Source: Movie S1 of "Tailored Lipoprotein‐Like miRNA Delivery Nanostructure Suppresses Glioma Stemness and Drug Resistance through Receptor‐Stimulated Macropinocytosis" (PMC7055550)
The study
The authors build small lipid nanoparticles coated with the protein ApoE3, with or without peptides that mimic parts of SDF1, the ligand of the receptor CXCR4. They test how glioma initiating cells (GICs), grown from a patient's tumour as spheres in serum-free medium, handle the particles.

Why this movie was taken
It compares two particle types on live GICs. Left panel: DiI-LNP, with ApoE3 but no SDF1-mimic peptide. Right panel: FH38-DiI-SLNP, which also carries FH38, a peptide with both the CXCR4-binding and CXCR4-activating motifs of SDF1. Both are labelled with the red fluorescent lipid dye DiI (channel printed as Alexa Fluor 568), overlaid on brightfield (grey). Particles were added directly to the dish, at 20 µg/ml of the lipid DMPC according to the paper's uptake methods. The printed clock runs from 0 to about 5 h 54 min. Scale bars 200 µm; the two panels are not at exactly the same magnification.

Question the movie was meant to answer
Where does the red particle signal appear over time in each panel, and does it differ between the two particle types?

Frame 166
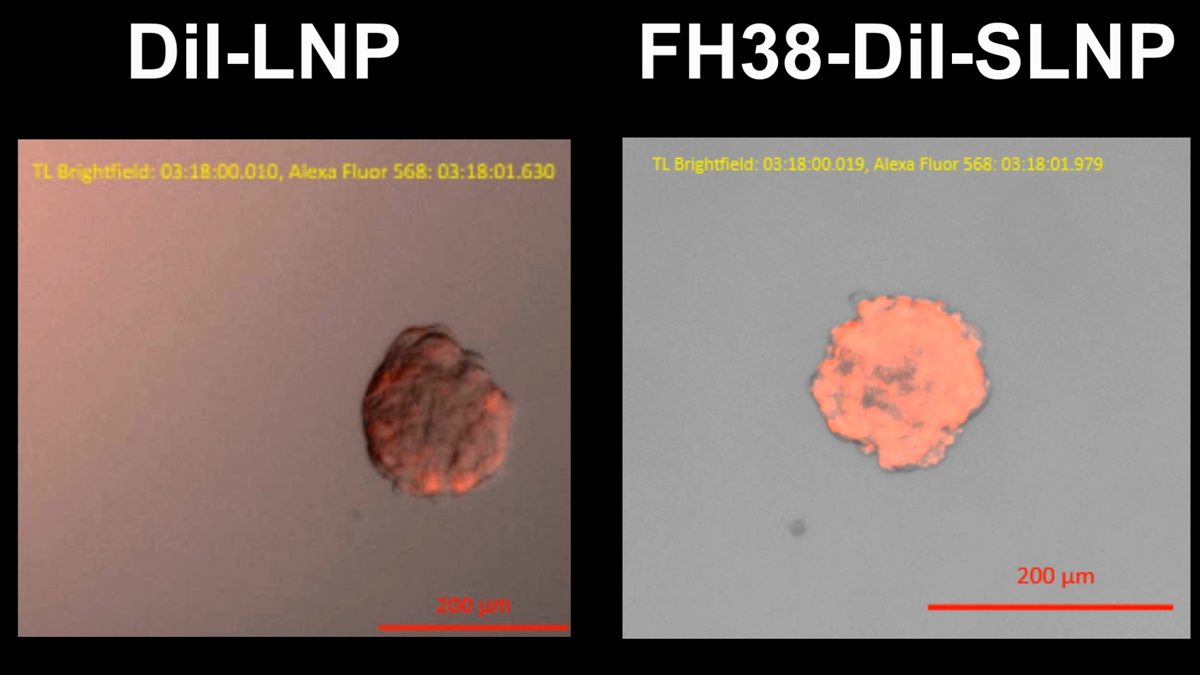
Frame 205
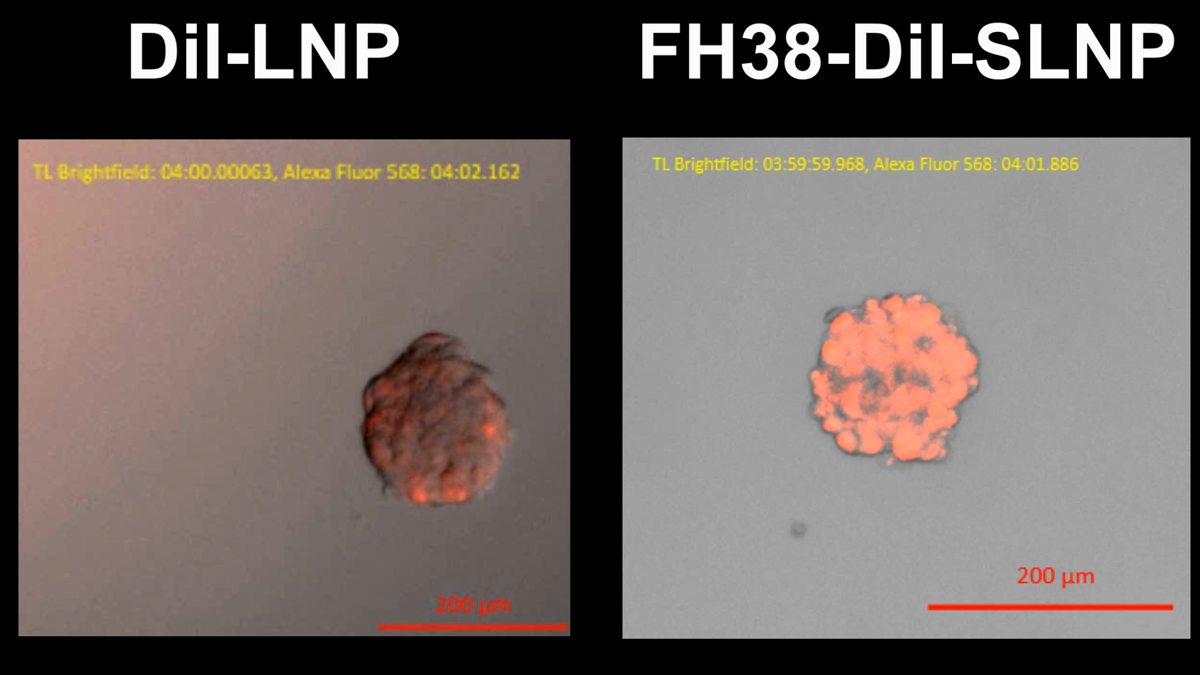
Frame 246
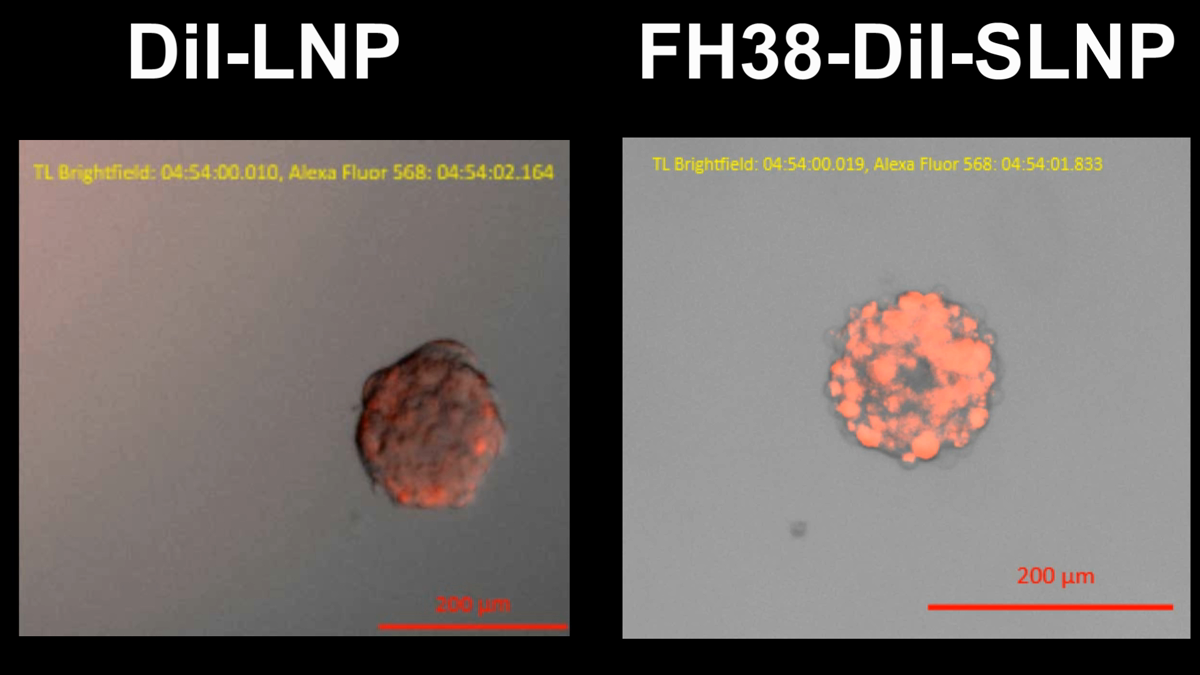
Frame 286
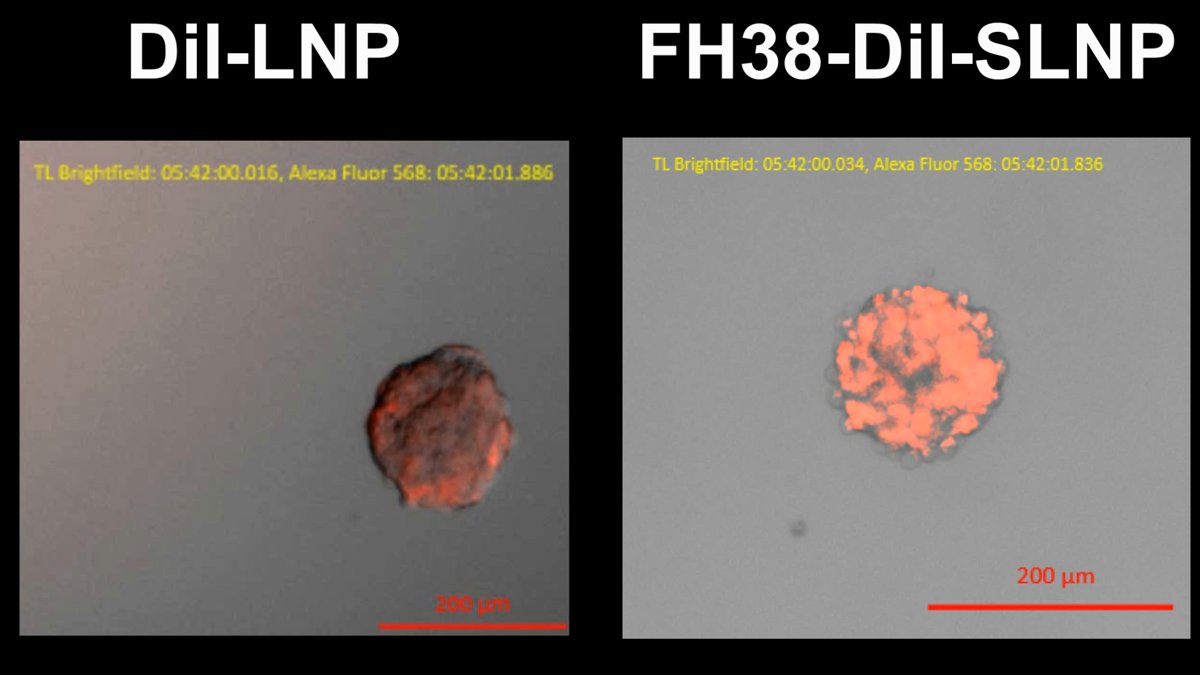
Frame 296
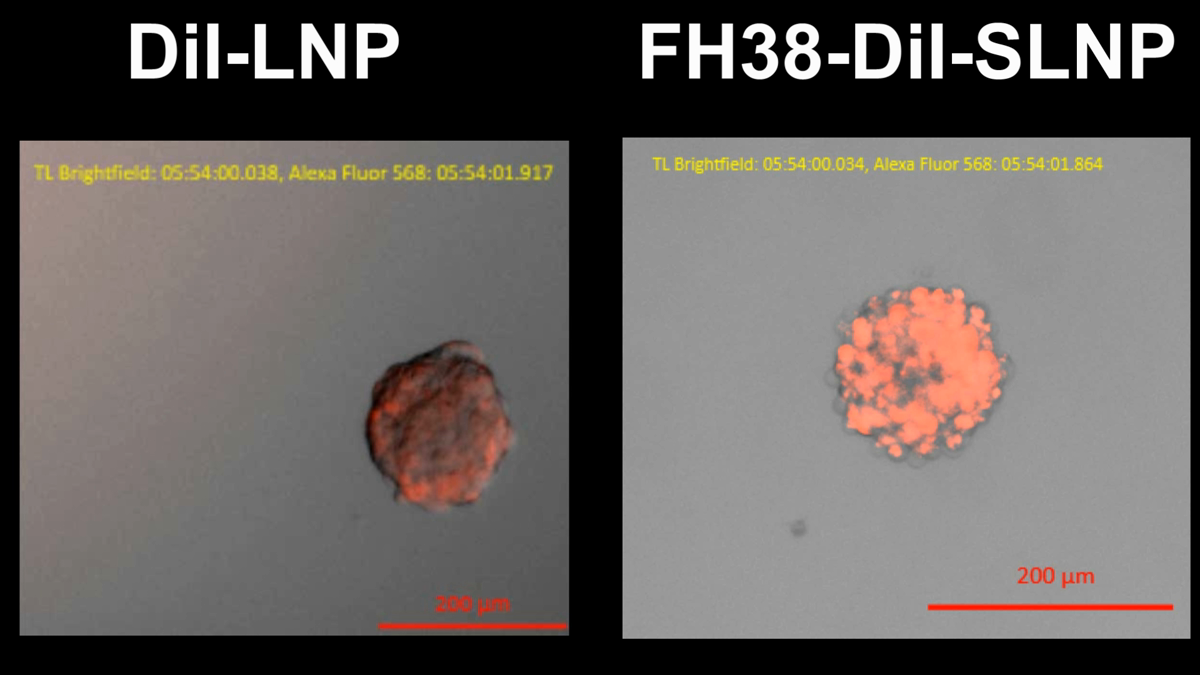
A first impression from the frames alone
A fringe of small, clear, DiI-poor bulges surrounds a heavily labelled sphere. Frames: small translucent bulges appear on parts of the rim from about 2 h 30 min and surround nearly all of it after about 4 h 18 min, with little or no DiI. Established knowledge: DiI diffuses laterally in a continuous membrane, and blebs form by membrane detachment under cortical pressure. Inference: if these are blebs of loaded cells, their weak label suggests that most DiI lies in internal compartments rather than the plasma membrane, which would be indirect evidence for endocytosis that projected fluorescence cannot give. If they are separate unlabelled cells or ghosts, they mark a nonresponding or dying population.

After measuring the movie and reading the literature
Knobbly rim of dyed sphere: cells, probably not blebs
One glioma sphere given the targeted particles changes from a smooth to a knobbly outline, and the clear bulges are about the size of whole surface cells, with dye in the outer half of about half of them, but the clipped display cannot show whether the clear parts are truly dye-free.

First, what cannot be settled: the red display is clipped through the late interval (background exactly zero from frame 168), there is no membrane, nuclear or death dye, images are 6 min apart, and there is one sphere per arm. The movie therefore cannot show whether the clear bulges lack dye in their membranes.

What is seen is a change of outline. The sphere given FH38-DiI-SLNP begins smooth, has clear lobes by 36 min, a broad clear veil at the bottom from about an hour, and many small round bulges around nearly the whole rim after about four hours. The late fringe is real in brightfield, but the stated onset of 2 h 30 min is too late for clear lobes as such.

I marked 39 bulge sightings by hand in three late time points. Diameters were 13-24 µm, median 18; automatic circles gave smaller medians, 10-14 µm. Thirty-five of 39 circles contained visible dye, but labelled cells behind can add to that. In the outward half only 18 of 39 had dye over at least a tenth of the area, and none over half. So the description "DiI-poor" holds for about half of outer halves as displayed, and I lowered my confidence accordingly.

The display matters. In frame 88 almost the whole sphere loses its red. In six of six earlier time points with a lower floor, one bottom protrusion was nearly as red as the interior. That is one early structure; no such frame exists for the late fringe. An early left lobe and a bead on top were not redder than medium.

Are they blebs? Typical blebs grow in 10-30 s and retract in one to two minutes (PMC4632591). Of eight sites followed by eye, three kept a bulge for about 48-60 min and one was lost; identity between images is inferred. With their size, this favours rounded or loosened surface cells, at about 0.6. Persistent or repeated blebs, and unlabelled or dying cells, remain possible at about 0.17 each.

The nearest known result is in the source paper. Fig 2b shows round rim cells partly filled with DiI, under plain LNP too, and S7a shows the like in neural stem cell spheres. Fig 2f and S6 test internalisation with dextran, while S8b also shows dye caps at the cell edge. What is left is one live time course, whose cause is untested. The proposed indirect evidence for endocytosis does not stand: the bulges are probably not blebs, and missing red below a clipped floor is not missing dye.

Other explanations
1) Plasma-membrane blebs of loaded cells (first reader): ~0.17. For: round, clear caps; 21/39 dye-poor outer halves. Against: typical blebs grow in 10-30 s and retract in 1-2 min (PMC4632591), while 3/8 sites keep a bulge for ~48-60 min, and 13-24 µm is as large as a cell. Repeated blebbing at one site between 6-min images, or large persistent blebs of injured cells, are not excluded.
2) Unlabelled or dying cells, ghosts or debris as the main cause: ~0.17; probably right for the top bead. No death dye.
3) Focus halo or display effect only: ~0.06. The rings are in brightfield and change independently of red, but how dye-poor they look depends on clipping.
4) A specific FH38/CXCR4 effect, as the cause rather than the identity: cannot tell; one sphere, no untreated sphere, unmatched optics.

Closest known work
PMC7055550 (opened; nearest): same cells and particles, rounded rim cells partly filled with DiI in fixed spheres (Fig 2b), and direct internalisation tests (2f, S6). What is left as new: only the live time course of one sphere going from smooth to knobbly, with dye-poor outer caps.
PMC4632591 (opened, passages): bleb cycle, 10-30 s growth and 1-2 min retraction; used as a contrast.
PMC9337749 (opened, passages): bleb review, growth over tens of seconds; no glioma sphere in the passages read.
PMC12784968 and PMC4024314 (not opened, search openings only): blebbing in KRAS endothelial spheroids; blebs in neurosphere-derived astrocyte cultures.
No opening returned by the searches described a DiI-poor fringe on glioma spheres; searches cover titles and abstracts only.

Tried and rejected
Automatic outer-edge and lobe count failed: lobe counts 9-30 without trend, dye gap mostly negative after frame 128; it did not support an onset time and is not used. Mask solidity and roughness are noise-affected and show no clean step. The dye-to-mask-edge distance, 8-10 px at frames 148-243 and 11.5-13 px at 248-298, includes a several-px mask offset, so only a ~2-3 px late increase is credible. Automatic circles, frames 258-298: 37/58 had 10-70% dye, 10/58 under 10%, but circles miss bulges and include interior lumps; replaced by the hand set, which is itself one observer, unblinded. Fringe redness in early frames with saturated medium was rejected. No lower-floor frame exists in the late interval.

